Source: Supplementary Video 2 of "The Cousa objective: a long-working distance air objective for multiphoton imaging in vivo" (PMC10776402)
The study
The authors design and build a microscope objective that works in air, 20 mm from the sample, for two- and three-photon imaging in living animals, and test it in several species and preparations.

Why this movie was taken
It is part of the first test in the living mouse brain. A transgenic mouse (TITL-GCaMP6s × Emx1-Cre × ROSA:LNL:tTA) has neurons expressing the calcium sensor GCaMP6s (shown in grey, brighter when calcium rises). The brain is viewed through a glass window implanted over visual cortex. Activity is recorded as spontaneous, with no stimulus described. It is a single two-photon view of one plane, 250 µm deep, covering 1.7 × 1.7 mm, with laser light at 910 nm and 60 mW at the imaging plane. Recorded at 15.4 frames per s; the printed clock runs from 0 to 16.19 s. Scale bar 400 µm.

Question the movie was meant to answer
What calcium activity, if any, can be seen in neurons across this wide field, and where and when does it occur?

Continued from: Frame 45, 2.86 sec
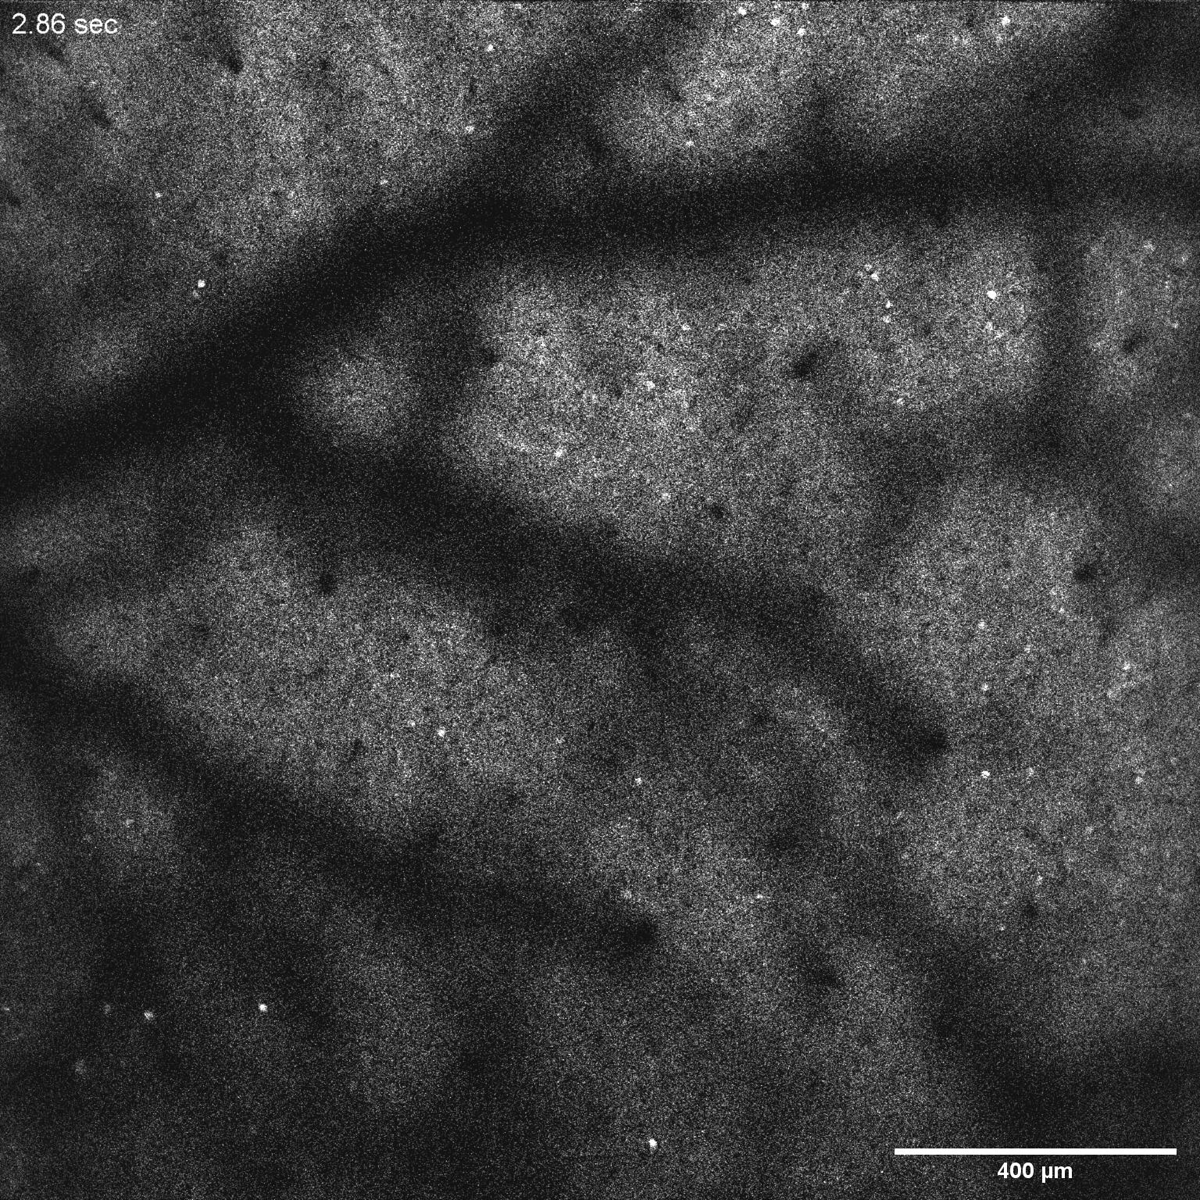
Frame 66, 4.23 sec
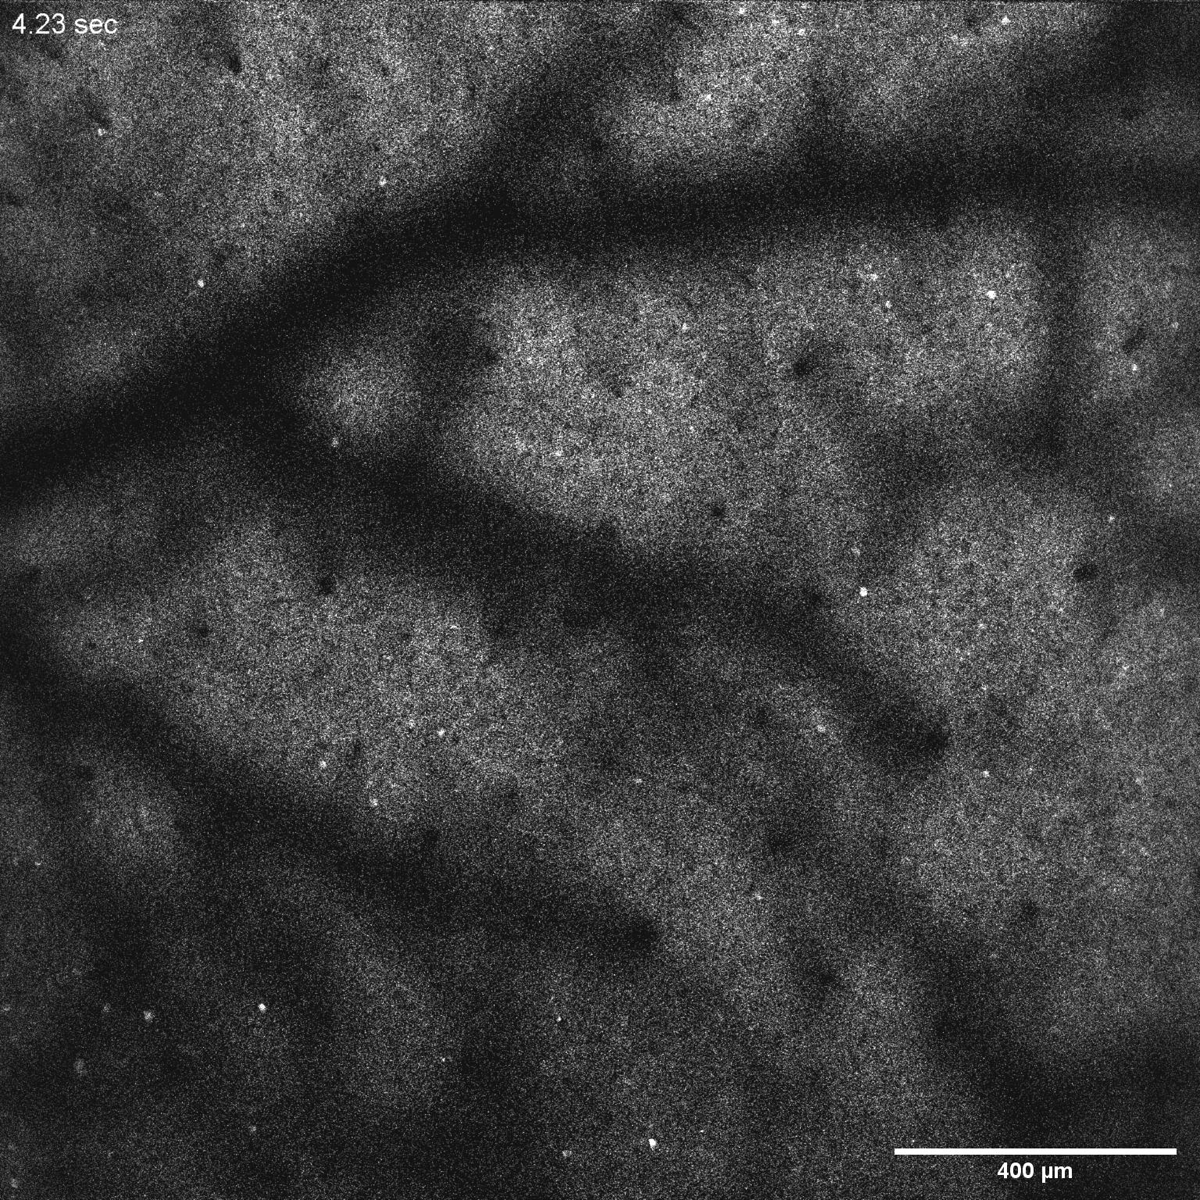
The cortex returns to sparse firing after the surge at 2.4 s, as new excitatory neurons fire singly and many of the previous set recover. The clearest transient is beside the far part of the middle vessel: a soma not evident at 3.77 s appears at 4.03 s and is among the brightest in the field by 4.23 s. Nearby vessel profiles and steady cells hardly change during that rise, so calcium entry during a burst explains it well. Another neuron, roughly 500 µm away in the cortex beyond the descending branch, had already brightened by 3.2 s and stays visible, so these two did not start together.

Most neurons beyond the middle vessel that were bright around 2.5 to 2.9 s have faded by now, as have several between the upper and middle vessels. Their declines spread over a second or more, as expected when calcium is extruded and GCaMP6s releases it.

The neuropil sinks to its lowest level so far, so somatic bursts can continue without a tissue-wide rise. The persistent neurons below the lowest vessel stay bright, unlike the surge's responders, again favouring a high baseline or sustained firing.

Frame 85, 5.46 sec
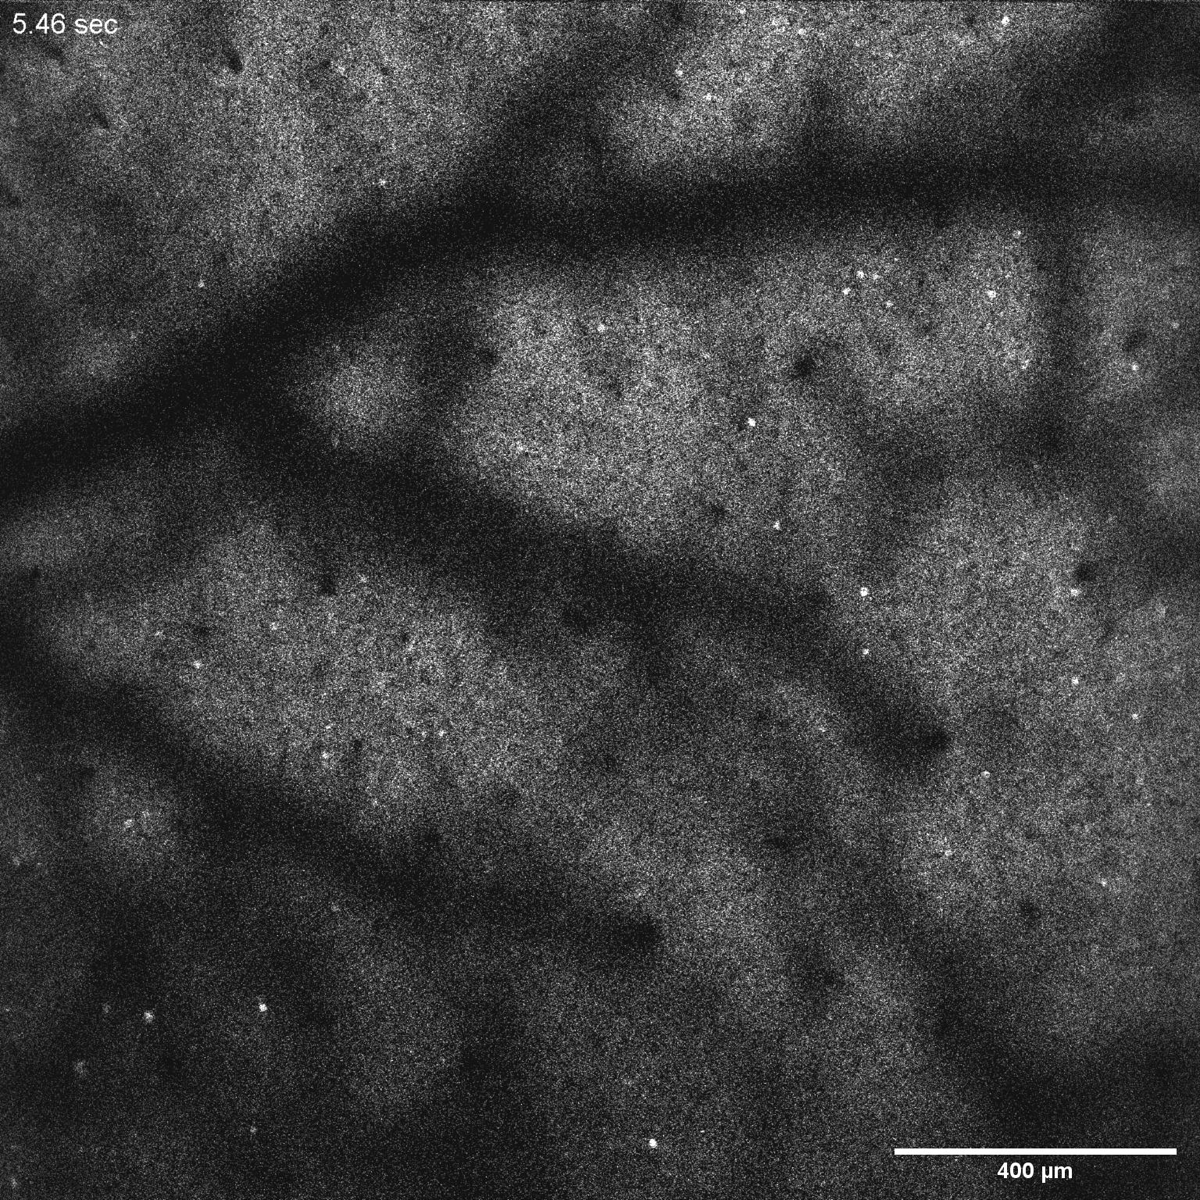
Spontaneous firing recruits excitatory neurons around the middle vessel one after another, rather than together. Three somata spread over about 360 µm brighten in turn: the first, close to the middle vessel, climbs slowly between about 4.3 and 4.8 s; the second, farther toward the upper vessel, steps up steeply between 4.6 and 4.8 s; the third, beside the far part of the middle vessel, follows by about 4.9 s. All persist to 5.46 s. The order and different steepness suit separate bursts, some brief and some drawn out. They could share an input, but neurons elsewhere, between the middle and lowest vessels and in the upper cluster, brighten in the same half second, so the grouping around the vessel is not special.

Another neuron below the upper vessel follows by 5.27 s, a member of the upper cluster strengthens by 5.46 s, and one beyond the middle vessel is newly strong at 5.46 s. The neuron that peaked at 4.23 s remains bright, suggesting a strong burst or continued spikes.

The neuropil stays near its floor for most of this interval and only begins to lift at about 5.3 s, so until then activity is sparse.

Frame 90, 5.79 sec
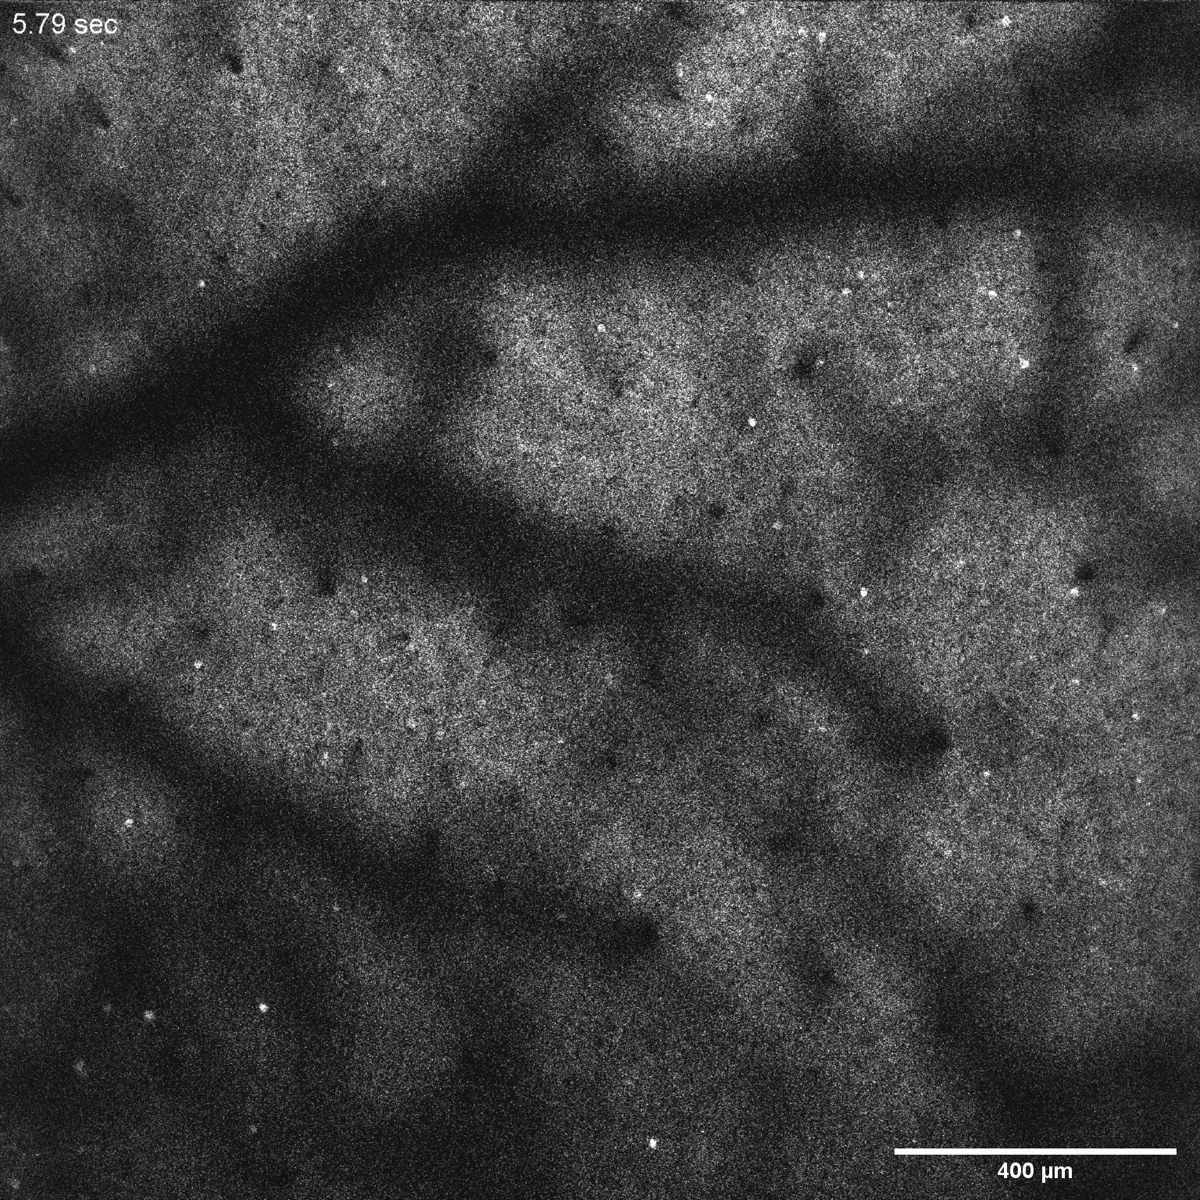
A second population surge builds as another excitatory neuron bursts. The neuropil brightens in every lit region, from about 3% above its floor at 5.46 s to 7% at 5.79 s. The rise is fastest between the middle and lowest vessels and in the cortex beyond the upper vessel, so calcium is probably entering many dendrites and axons there. It is slower than the surge at 2.4 s, so its drive probably ramps or arrives spread out in time.

In the cortex below the upper vessel, beside its descending branch, a soma that is just emerging at 5.46 s is bright by 5.60 s and stays so, as expected for calcium entering during a short burst. By 5.79 s one neuron below the far part of the upper vessel and one in the small island of tissue near the vessel fork are also starting to brighten.

Earlier responders diverge. The two members of the preceding trio nearest the middle vessel weaken modestly over about 0.2 s, which ordinary calcium clearance can explain. The third, and the neuron that peaked at 4.23 s, remain bright. Cell-by-cell timing therefore persists under the shared rise.

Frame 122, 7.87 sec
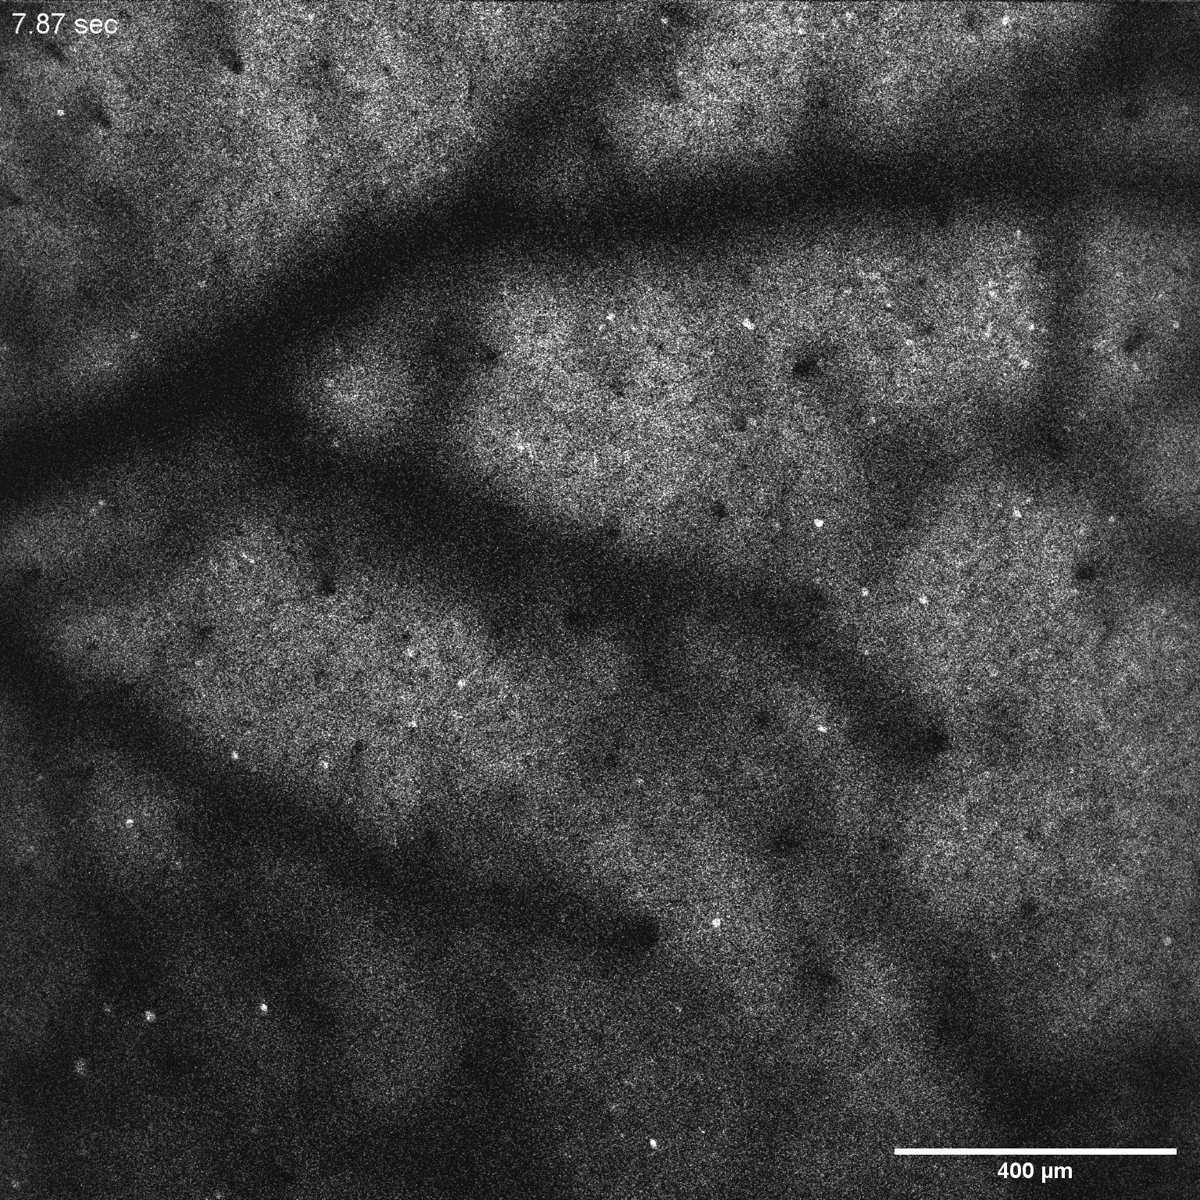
The surge crests across the field, and a compact group of excitatory neurons sits where it is strongest. Between the middle and lowest vessels, at least three somata within about 100 µm of one another are faint at 5.79 s and bright by 6.11 s, then decline unevenly to 7.87 s. The neuropil around them rises by about 12 to 14% from its level before the surge, against 3 to 6% beyond the middle vessel. The local spiking and the dendritic and axonal calcium therefore probably share a drive, such as common input or recurrent excitation; neither can be tested here. Neuropil stays high from about 6.0 to 6.4 s, falls by 7.1 s and gives a smaller, broad rebound near 7.75 s.

Somatic activity then shifts. Two neurons about 300 µm apart between the upper and middle vessels brighten in turn, one by 6.6 s and the other by 6.83 s, and both stay bright. Another near the end of the lowest vessel joins between 7.15 and 7.54 s, as the neuropil is at its lull.

The steep responder of 4.8 s fades gradually to about a third of its peak by 7.87 s. That is slow for one small GCaMP6s transient, so it probably spiked repeatedly.

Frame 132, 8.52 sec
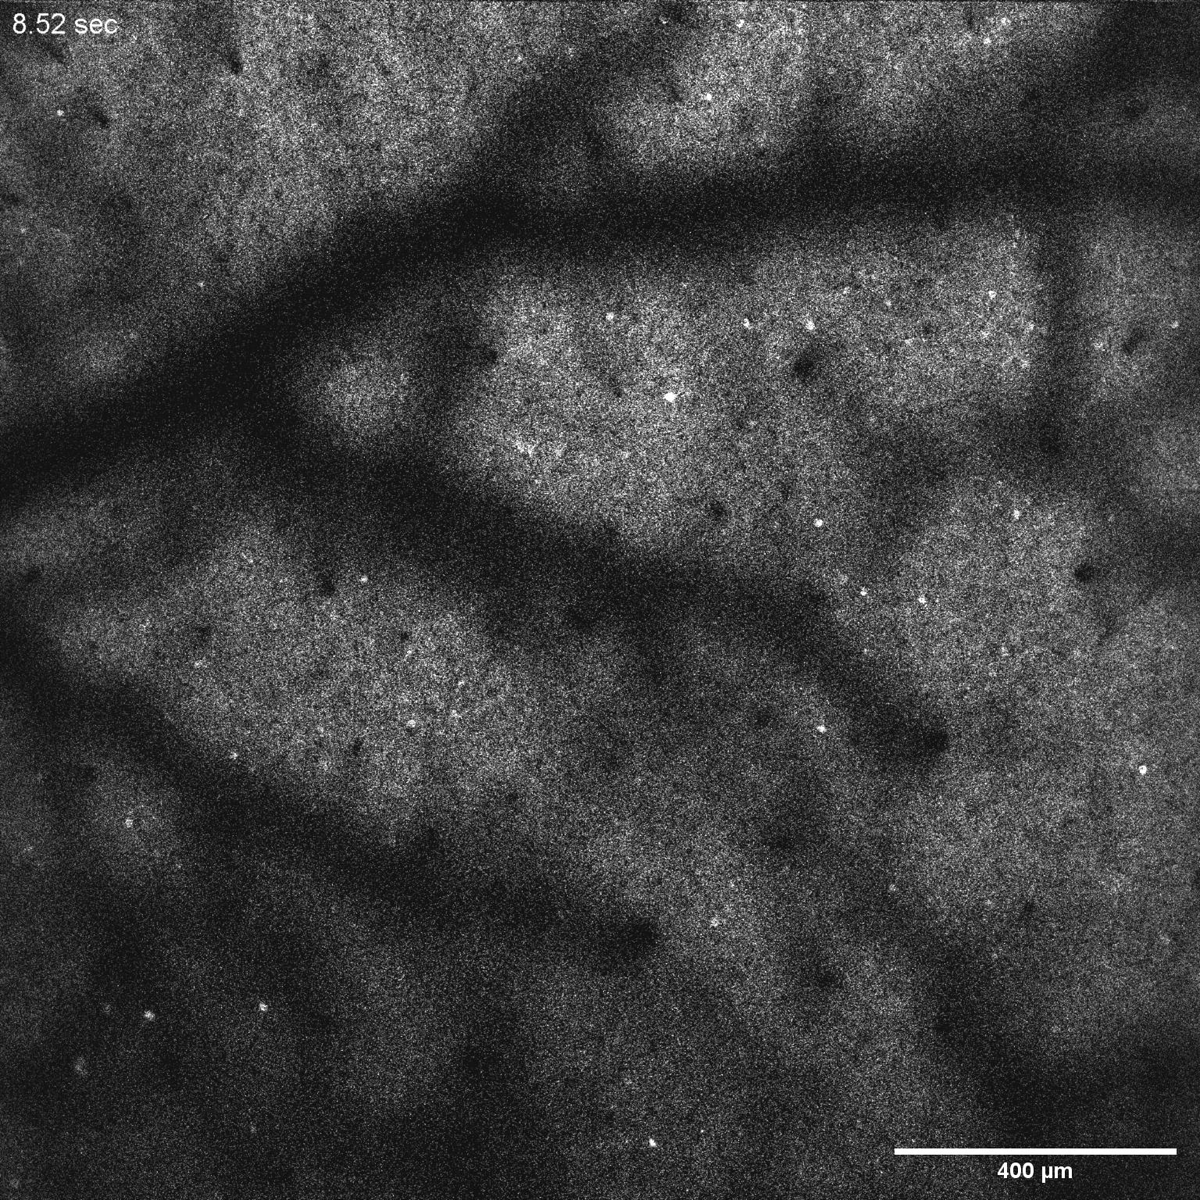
Another strong excitatory burst begins between the upper and middle vessels while the population signal ebbs. A soma indistinguishable from background at 7.87 s is half-risen at 8.06 s, bright by 8.19 s and among the brightest in the field to 8.52 s. The steady neurons and larger vessel profiles around it barely change, so rapid calcium entry during several closely spaced spikes explains it. A second neuron, about 220 µm away toward the upper vessel, follows by 8.32 s. The stagger could reflect spread through local connections or simply independent firing. By 8.52 s another soma, near the far edge, is also clearly bright.

Earlier responders recover. The neuron near the end of the lowest vessel is much weaker about a second after it appeared, as expected for calcium clearance and GCaMP6s decay. The coordinated group between the middle and lowest vessels fades further, and one of the pair between the upper and middle vessels dims while its partner stays bright, so the two decay independently.

The neuropil falls by about 3 to 4% after its small rebound, so these new bursts belong to single cells rather than to a surge.

